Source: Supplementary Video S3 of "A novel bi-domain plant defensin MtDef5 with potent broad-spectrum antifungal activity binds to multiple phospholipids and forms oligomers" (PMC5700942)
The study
The authors characterise MtDef5, a two-domain defensin peptide from the legume Medicago truncatula, and test how it acts on filamentous fungi, using growth assays, lipid-binding assays and live-cell confocal imaging.

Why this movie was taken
It follows fluorescently labelled peptide together with a nucleic acid dye in living Fusarium graminearum germlings (germinated conidia). Red is MtDef5 labelled with DyLight550 (1.5 µM, the minimal inhibitory concentration of the labelled peptide). Green is SYTOX Green (0.5 µM), used here as a nuclear stain; it enters only cells with a compromised plasma membrane and brightens strongly on binding nucleic acids. Grey is the transmitted-light image. Single merged panel, confocal time-lapse at room temperature. The legend gives 3 min 30 s between images; the frame count and the printed clock fit about 3 min better. The clock runs from 0 to about 2 h 3 min; the delay between adding peptide and the first frame is not stated. Scale bar 5 µm. The last frame is black apart from the scale bar and clock.

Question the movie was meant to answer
Where are the labelled peptide and the SYTOX Green signal in the germlings over time, how do they relate to each other, and does the appearance of the cells change?

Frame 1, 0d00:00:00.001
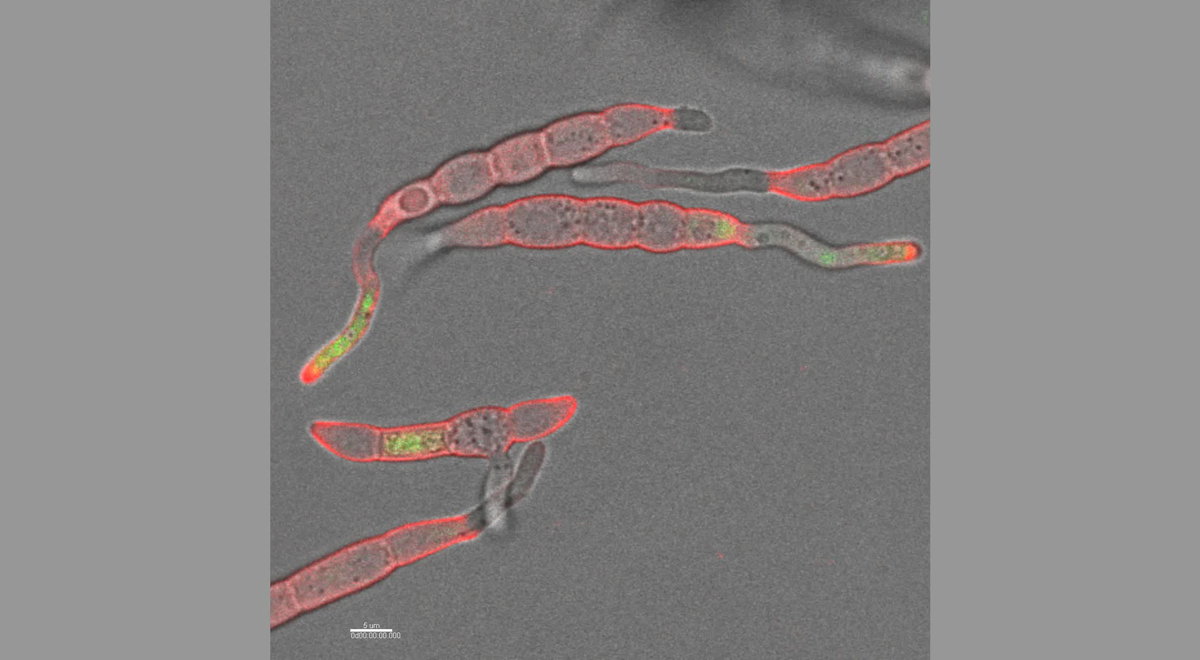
Each germling is a Fusarium macroconidium, a spore divided by septa into a chain of cells, some of which have sent out germ tubes. Germ tubes normally grow at the tip, where vesicles deliver new membrane and wall. Septal pores link neighbouring cells but can be plugged (PMC5745230), so one compartment can die while the next survives. The experiment asks whether the cationic defensin MtDef5, known to bind membrane phospholipids, stays at the surface or enters, and how that relates to plasma membrane failure, reported by SYTOX Green.

The attack is already under way. MtDef5 outlines most conidial cells and marks some septa, a pattern that fits binding to the wall, the plasma membrane or both, which cannot be separated at this resolution. It is concentrated at two germ-tube tips but sparse along several tube flanks, perhaps because the growing apex is more accessible. SYTOX Green has entered behind both tips, in the middle conidium's end cell that bears one of these tubes, and in one conidial compartment of the lower germling, so those membranes are compromised. Its granular, spread-out signal suggests cytoplasmic RNA as well as nuclei. Most peptide-coated cells still exclude the dye. They include the upper germling's cell with a large, probably vacuolar, round body, although MtDef5 signal already lies in the cytoplasm around that body. Surface binding alone has therefore not yet let the dye through.

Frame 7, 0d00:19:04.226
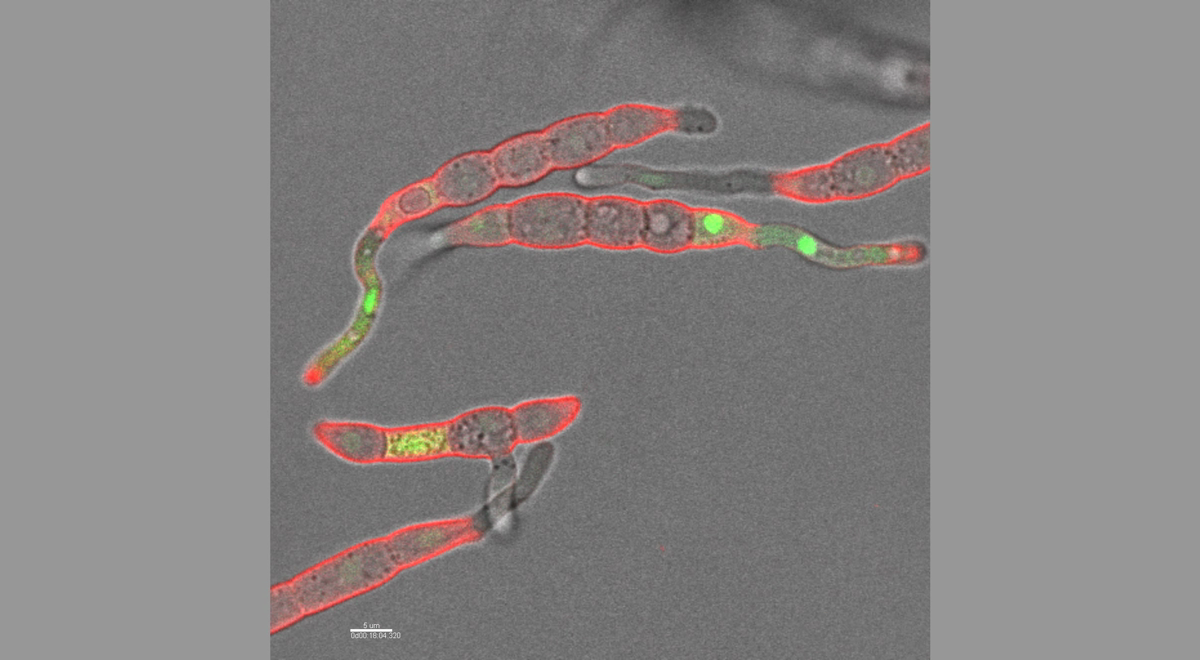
The cells breached earlier are now flooding with SYTOX Green, and the dye is settling on their DNA. In the end cell of the middle conidium, in its germ tube and in the upper germling's tube, patchy signal gives way within the first few frames to one compact bright body each, almost certainly a nucleus, over weaker cytoplasmic staining. The middle germling's tube nucleus also slips about 3 µm back toward the conidium, so its contents can still move after the breach. The breached compartment of the lower germling instead stays granular and gains internal MtDef5, so peptide entry accompanies membrane failure there.

The middle conidium's end cell stops sharply at its septum. Its neighbour still largely excludes dye, consistent with a closed pore, but a pale round body, probably a vacuole, enlarges inside it, hinting at stress without dye entry.

Faint SYTOX signal also appears in several other cells, including the right-hand germling's tube, where almost no peptide is visible. Leakage there evidently does not require a heavy local coat. The tubes advance by no more than about 0.5 µm in these 18 minutes, so tip growth is slow or paused.

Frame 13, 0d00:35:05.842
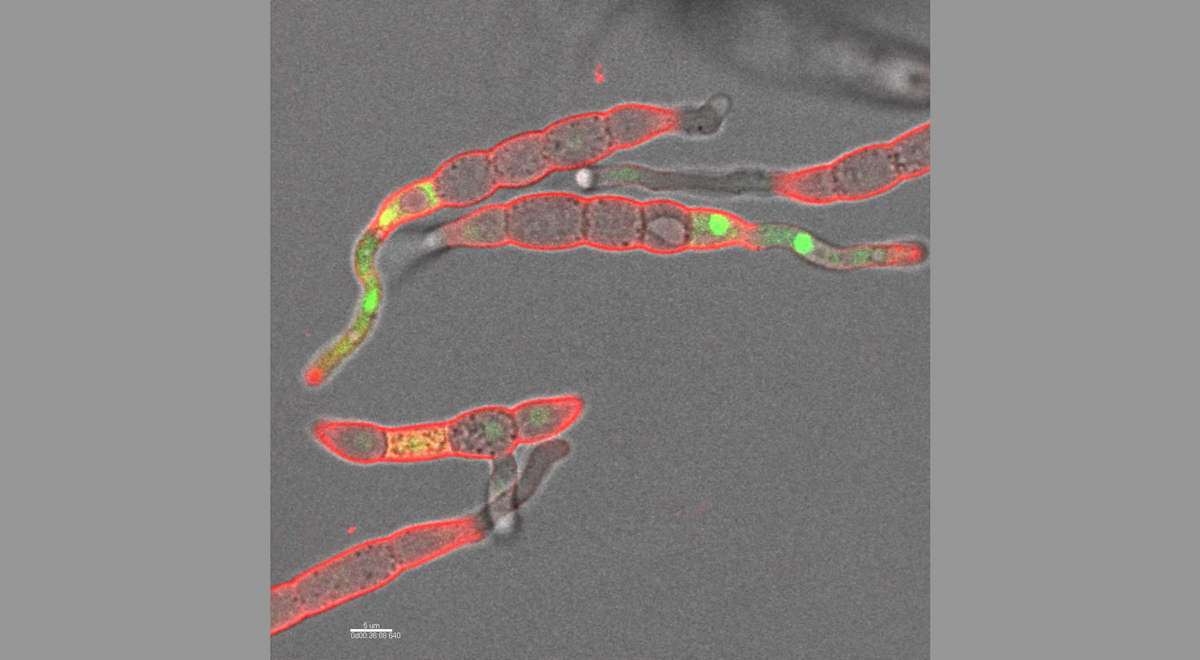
Membrane failure now reaches the conidial cell behind the upper germling's breached tube. SYTOX Green builds there frame by frame at a gathering pace, filling cytoplasm around the round vacuole but not the vacuole itself, so that inner membrane probably still holds. MtDef5, already present in that cytoplasm, rises only slightly and lags the dye. The next cell stays dark, so the septum again limits spread; whether dye came from the tube or through this cell's own membrane is unresolved.

In the lower germling's breached compartment, peptide gains on SYTOX signal, perhaps through continued MtDef5 binding, nucleic acid loss, dye displacement or bleaching. Its neighbours show weak, nucleus-sized SYTOX patches, suggesting slow leakage. In the middle conidium, the pale vacuole keeps swelling without dye entry, so internal disturbance does not depend on overt permeabilization there.

Tip growth persists in places. The peptide-poor tube of the lower-left conidium, which crosses the lower germling's side tube, lengthens and bends by roughly 2 µm, mostly in about 10 minutes, then slows. A clear bulge at the upper germling's bare tip could be regrowth or a bleb.

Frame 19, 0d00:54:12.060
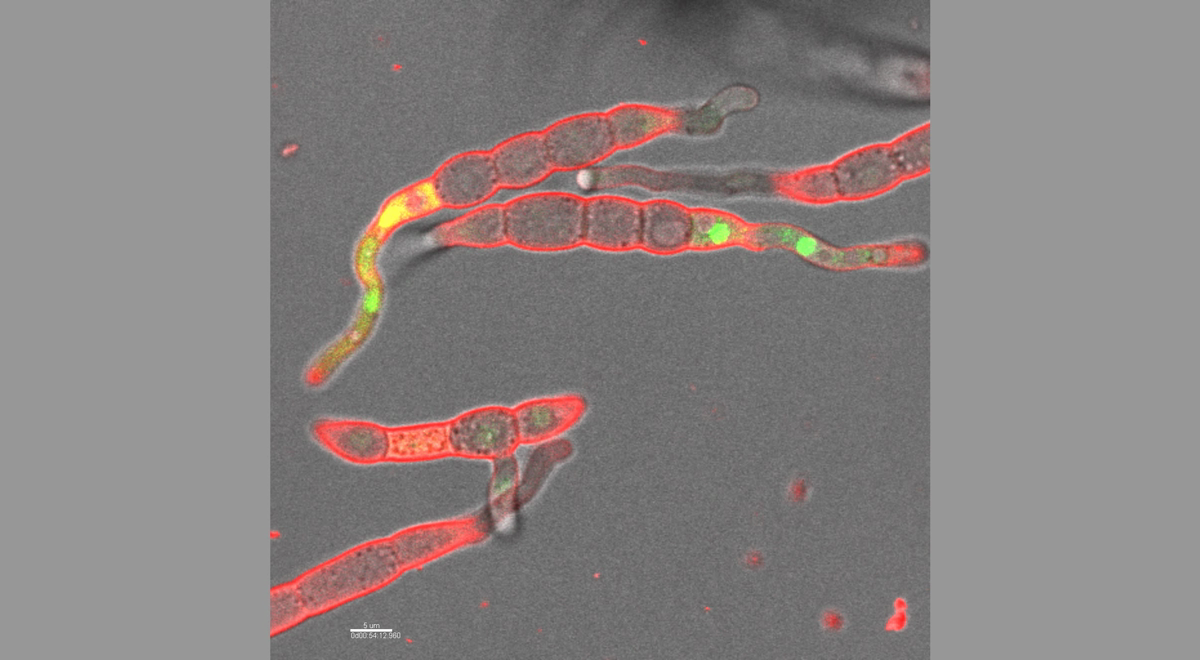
Peptide is now catching up with dye in the breached cells, while no further cell floods with SYTOX Green. In the upper germling's breached conidial cell, MtDef5 rises gradually alongside SYTOX, and the once dark vacuole shrinks and gains peptide signal, so its membrane is probably failing too. MtDef5 also increases inside the attached tube, whose nucleus keeps its dye. The lower germling's first breached compartment goes further, losing SYTOX as peptide dominates, while its neighbours keep their weak nuclear signal and a similar spot appears in its side tube.

The upper germling's bare-tip bulge lengthens steadily by about 4 µm into a peptide-poor tube, favouring regrowth over a bleb, although faint SYTOX now appears at its base and in the cell behind. By contrast, the lower-left conidium's tube, which had lengthened earlier, barely advances as MtDef5 signal rises in it; this is suggestive, not proof of cause.

The middle conidium's vacuole stops swelling and rounds up, with its cell still largely excluding dye, so its earlier enlargement did not signal imminent lysis.

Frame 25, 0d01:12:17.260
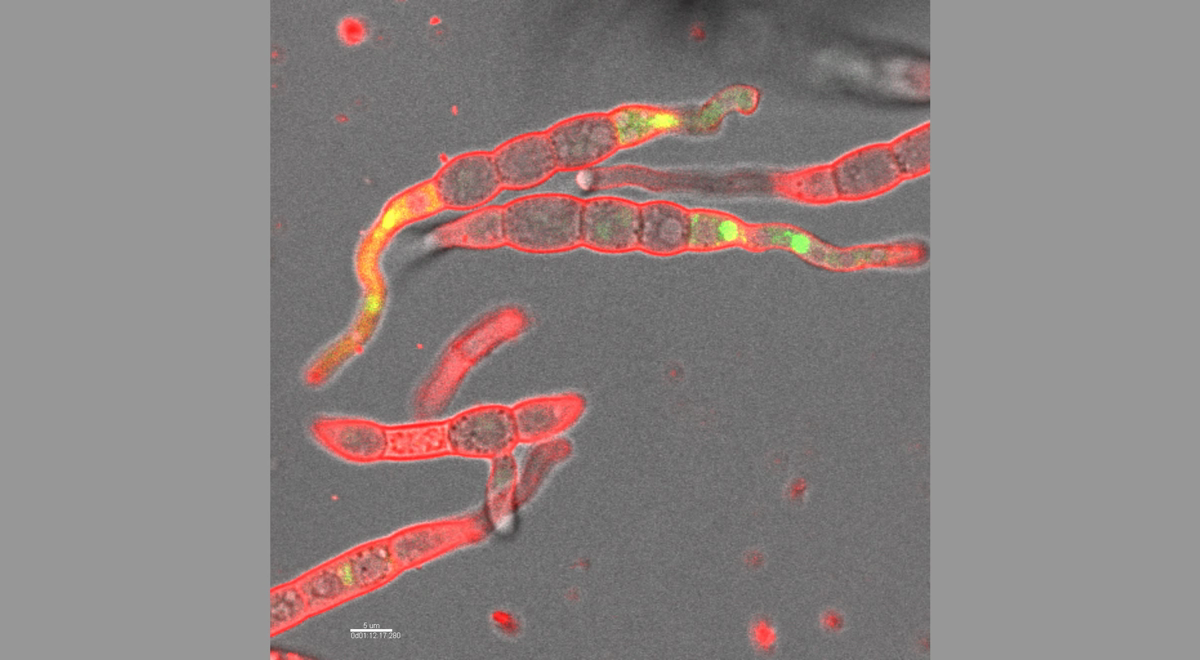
Membrane failure now overtakes the end cell of the upper germling, the one behind its regrowing tube. SYTOX Green first concentrates in a compact, probably nuclear, body over several frames, then abruptly fills the surrounding cytoplasm and the tube, and peptide joins it in the cell. The tube had already stopped elongating by about 60 min, and its tip turned into a hook edged with MtDef5 while still at full width. The hook therefore reflects misdirected or dying tip growth rather than collapse; the tube narrows only slightly as the dye floods in. Peptide-poor regrowth gave no lasting escape.

In the lower-left conidium, one cell reorganizes within about 3 min, at about 63 min: its granular cytoplasm gives way to round, vacuole-like bodies, bright MtDef5 spots and a SYTOX-stained nucleus, later squeezed narrow. Vacuoles also appear in the upper germling's next, still dye-free cell. In the middle conidium, faint SYTOX appears beyond the vacuolated cell, favouring separate leaks over spread through septa.

The lower germling's weak nuclear signals fade without flooding, so they did not herald rapid lysis; bleaching, dye displacement, DNA loss or membrane repair could explain this. The peptide-filled fragment nearby drifted in rather than grew.

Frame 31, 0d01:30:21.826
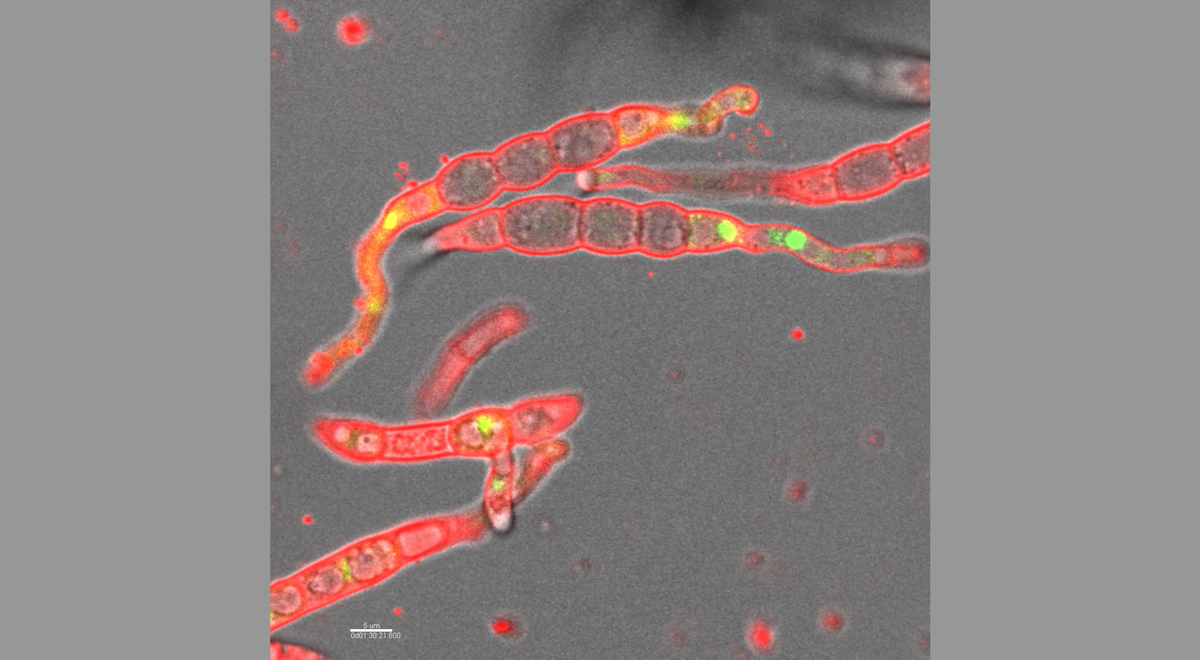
Peptide and dye entry part company in the lower-left conidium. By about 75 min its tapering end cell abruptly shows a large pale, probably vacuolar, body with MtDef5 filling the cytoplasm around it, yet SYTOX Green stays near zero. Its tube vacuolates in the same interval and gains some of both. The right-hand conidium's end cell also fills with peptide, gradually and almost without dye. Nucleic acid loss, blocked dye binding or a selective entry route could explain this.

The lower germling's last well-preserved cell then fails together with its side tube. Both stay granular, their weak nuclear staining nearly gone, until SYTOX brightens almost simultaneously in one compact, probably nuclear, body in each, suggesting a continuous cytoplasm. Within minutes MtDef5 fills the surrounding cytoplasm and pale vacuole-like bodies emerge, so here the two signals enter together. The germling's far end cell shows a flicker of SYTOX, partly fades, then abruptly resolves into round bodies flanking a dye-stained strip. Overt failure thus followed its weak early staining only after a long delay.

In the upper germling's end cell, MtDef5 overtakes cytoplasmic SYTOX. Peptide-positive particles gather outside both of its tubes and a dense clump appears at the long tube's tip, perhaps leaked material binding MtDef5.

The middle conidium's vacuole is less distinct, yet its cell still largely excludes dye; vacuolation alone does not commit a cell to rapid lysis.

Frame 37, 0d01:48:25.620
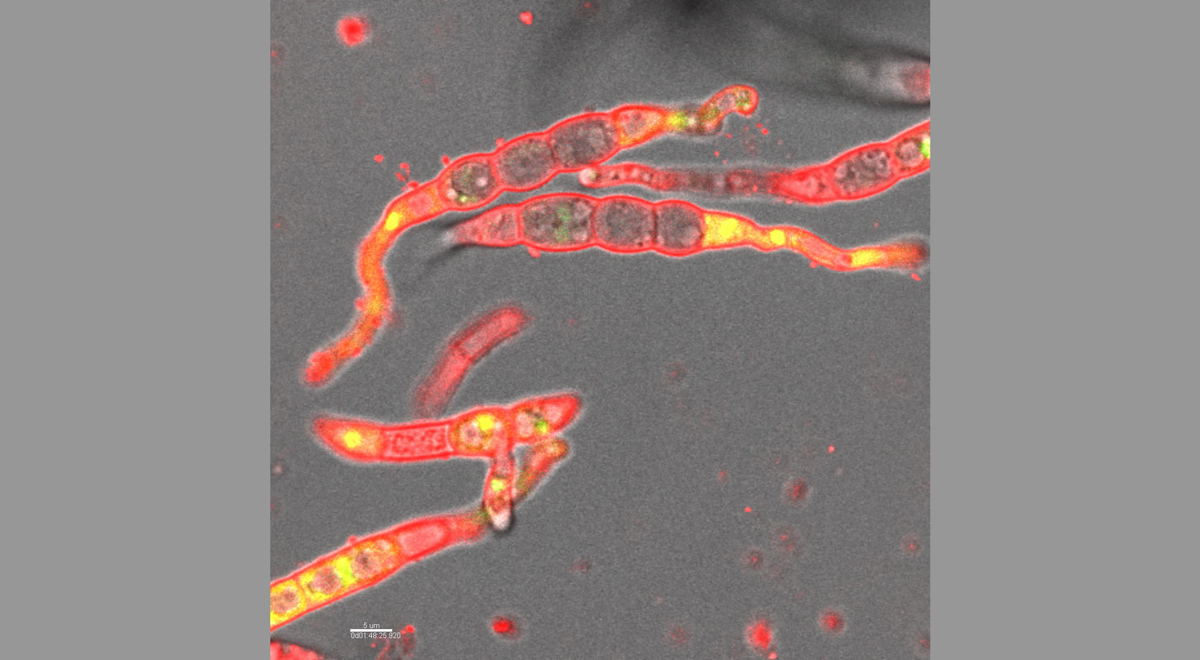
Early dye entry and final collapse now separate clearly in the middle conidium's end cell and tube. For over an hour SYTOX Green marked their nuclei while MtDef5 inside rose only slowly. Then a pale, probably vacuolar, body expands until it nearly fills the cell and takes on peptide signal. It pushes the stained nucleus out of the cell, so that two such bodies sit side by side in the tube. Within the next interval the vacuole is gone and MtDef5 and SYTOX flood cell and tube together. The vacuole has probably ruptured during a much larger membrane failure. The adjoining cell stays dark, so its septum still holds. Dye entry and bulk peptide entry were thus separate events, and the early dye-positive cells were not necessarily dead.

The lower-left conidium follows more gradually, the cytoplasm of its inner cells filling with both signals around dye-excluding vacuoles. The lower germling's far end cell loses its round bodies as SYTOX concentrates in one nucleus-like spot.

New vacuoles with SYTOX signal appear in the lower germling's opposite end cell, the right-hand conidium, the upper germling's cell next to its first flooded one, and, faintly, the middle conidium's large far cell, suggesting a recurring intermediate stage.

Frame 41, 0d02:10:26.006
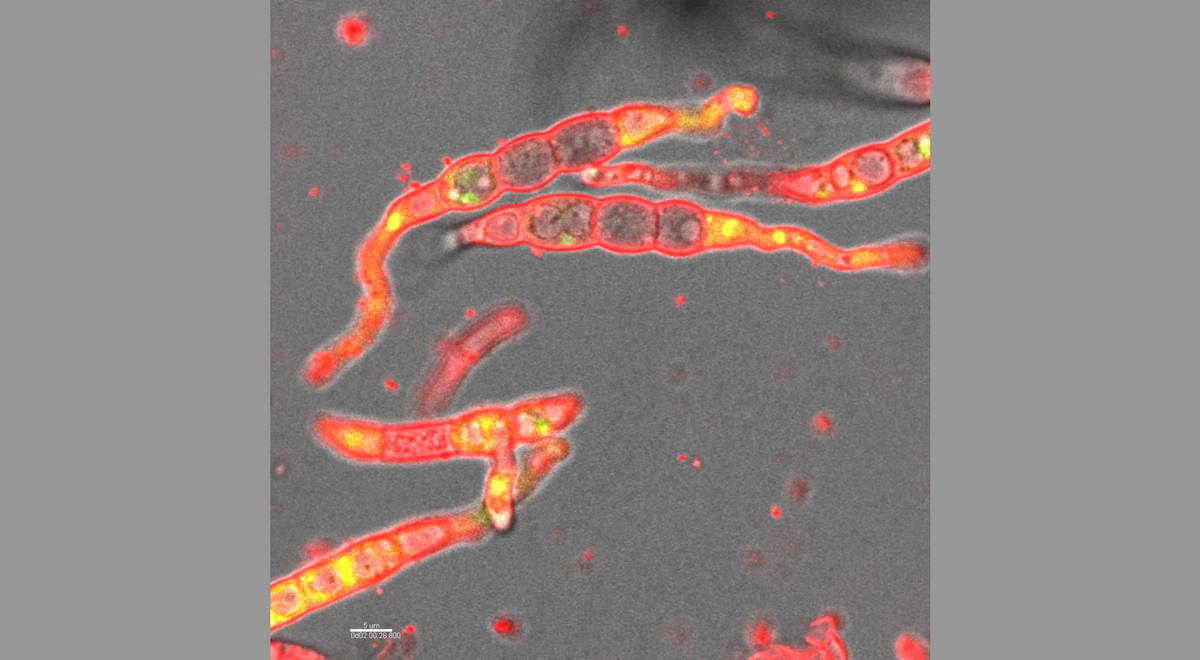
Collapse reaches two more places by about 2 h on the printed clock, each in a single interval of roughly 3 min. In the right-hand conidium, granular cytoplasm abruptly gives way to large vacuole-like bodies separated by MtDef5- and SYTOX-rich patches, repeating the lower-left conidium's transition. Later, the upper germling's hooked tube loses its internal granules and bodies as both signals flood it, long after dye first entered. Earlier permeabilization evidently left some internal compartments standing.

In the lower germling, SYTOX spreads and dims in the far end cell and breaks into patches in the cell bearing the side tube, consistent with nuclear breakdown. In the side tube itself the stained body enlarges to about twice its area, becomes ring-like and brightens together with MtDef5, so that nucleus is probably swelling as more dye reaches it. The middle conidium's large far cell gains clearer vacuoles but does not flood. The upper germling's two central cells still largely exclude dye despite heavy surface peptide, so susceptibility remains compartment-specific.

As flooding fades in the middle conidium's end cell, a compact nucleus-like body stands out there again. The nucleus pushed into the tube just before collapse has probably slid back once the vacuole gave way.

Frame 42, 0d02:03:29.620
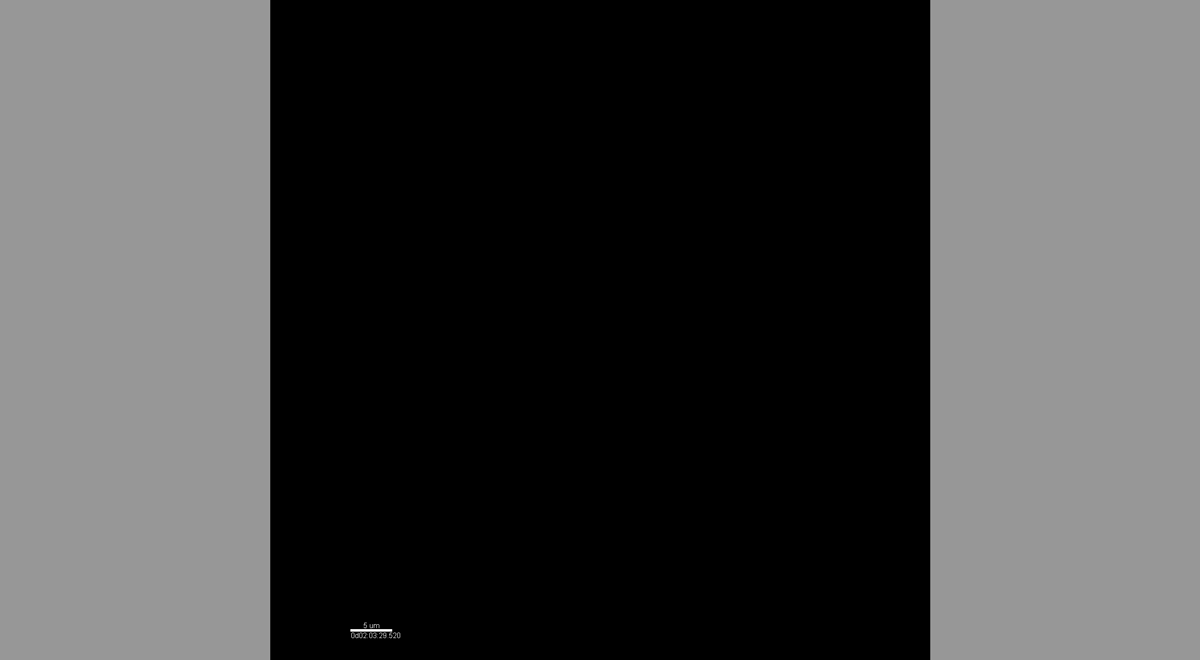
The germlings' state at the end cannot be read: the frame holds no fluorescence or transmitted-light signal, so its blackness is missing data, not loss of MtDef5 or SYTOX Green from the cells. The last evidence is one interval earlier, at about 2 h on the printed clock.

There, MtDef5 coats nearly every conidial cell, yet the upper germling's two central cells and two adjoining cells of the middle conidium, one with a distinct round vacuole, still largely exclude dye. Surface binding is therefore not sufficient for failure within this time. Elsewhere, individual compartments had leaked, vacuolated or flooded at different times, probably reflecting differences in membrane state, peptide access or repair. Dye exclusion does not prove that the remaining cells are viable, and without an untreated control here, light or dye stress may have contributed.

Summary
MtDef5 coats *Fusarium* conidial cells, but their membranes fail one compartment at a time. At 0 min, peptide outlines most conidial cells and two tube tips, while SYTOX Green has clearly entered only both tubes behind those tips, the middle conidium's end cell and one cell of the lower germling. By 36 min, dye has settled on compact, probably nuclear, bodies, and the upper germling's cell behind its breached tube is filling. The upper germling's bare tip regrows by about 4 µm, then hooks; by 72 min its end cell and this tube have taken up dye. A lower-left cell vacuolates abruptly at about 63 min, and its neighbouring end cell fills with peptide almost without dye by 75 min. Around 90 min, the lower germling's last well-preserved cell and side tube take up dye and peptide. By 108 min, the middle conidium's end cell and tube have flooded with both. By about 2 h, the right-hand conidium has vacuolated abruptly, while several peptide-coated cells still largely exclude dye. Peptide binding thus precedes failure by very different delays, probably reflecting differences in membrane state, access or repair.

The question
The movie answers the question partly. MtDef5 is first mainly at the cell surface, septa and some tips (0 min), then fills failing cells (72 and 108 min). SYTOX Green first gives granular or nuclear signal and later often fills cytoplasm. The signals overlap late but are not locked together: nuclei stain for over an hour while peptide inside rises slowly (36 and 72 min), the lower germling's first breached cell loses dye as peptide dominates, and two end cells fill with peptide almost without dye. Selective nuclear targeting of MtDef5 is not shown. Before flooding, the middle germling's tube nucleus carries no more peptide than nearby cytoplasm; afterwards peptide overlaps nuclei and cytoplasm alike, with a display too saturated to rank them. Appearance clearly changes through vacuolation, loss of granularity and tube hooking. The paper's other *Fusarium* movie, without SYTOX Green, also shows peptide filling cells one by one, so the dye is not needed for that. The movie cannot show what caused entry: there is no untreated control, earlier events are missed, wall and membrane are unresolved, and the final frame is blank.

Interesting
1. Permeabilization may have two stages. The middle conidium's end cell admits dye early, but floods with both signals within one interval, just after its probable vacuole has expanded and pushed the nucleus into the tube. Small lesions might precede vacuole rupture. Confidence is moderate; a vacuolar membrane marker, size-graded dyes and faster imaging would test it.

2. Septa probably confine damage. The middle conidium's breached, later flooded, end cell borders a dye-excluding cell for two hours. Plugged pores could save neighbours, or each cell could differ in susceptibility. The boundary is clear, but the mechanism is uncertain. Labelled Woronin bodies (organelles that plug septal pores), plugging mutants and laser-wounding one cell would help.

3. New tube surface may initially bind little peptide. The upper germling's regrowing tube is peptide-poor until it stops elongating, and the right-hand tube gains a coat only late. Different lipids, wall composition or fresh surface outpacing binding could explain this. Confidence is low to moderate, because focus also matters. Z-stacks with wall and lipid markers, and peptide added at different growth stages, would test it.

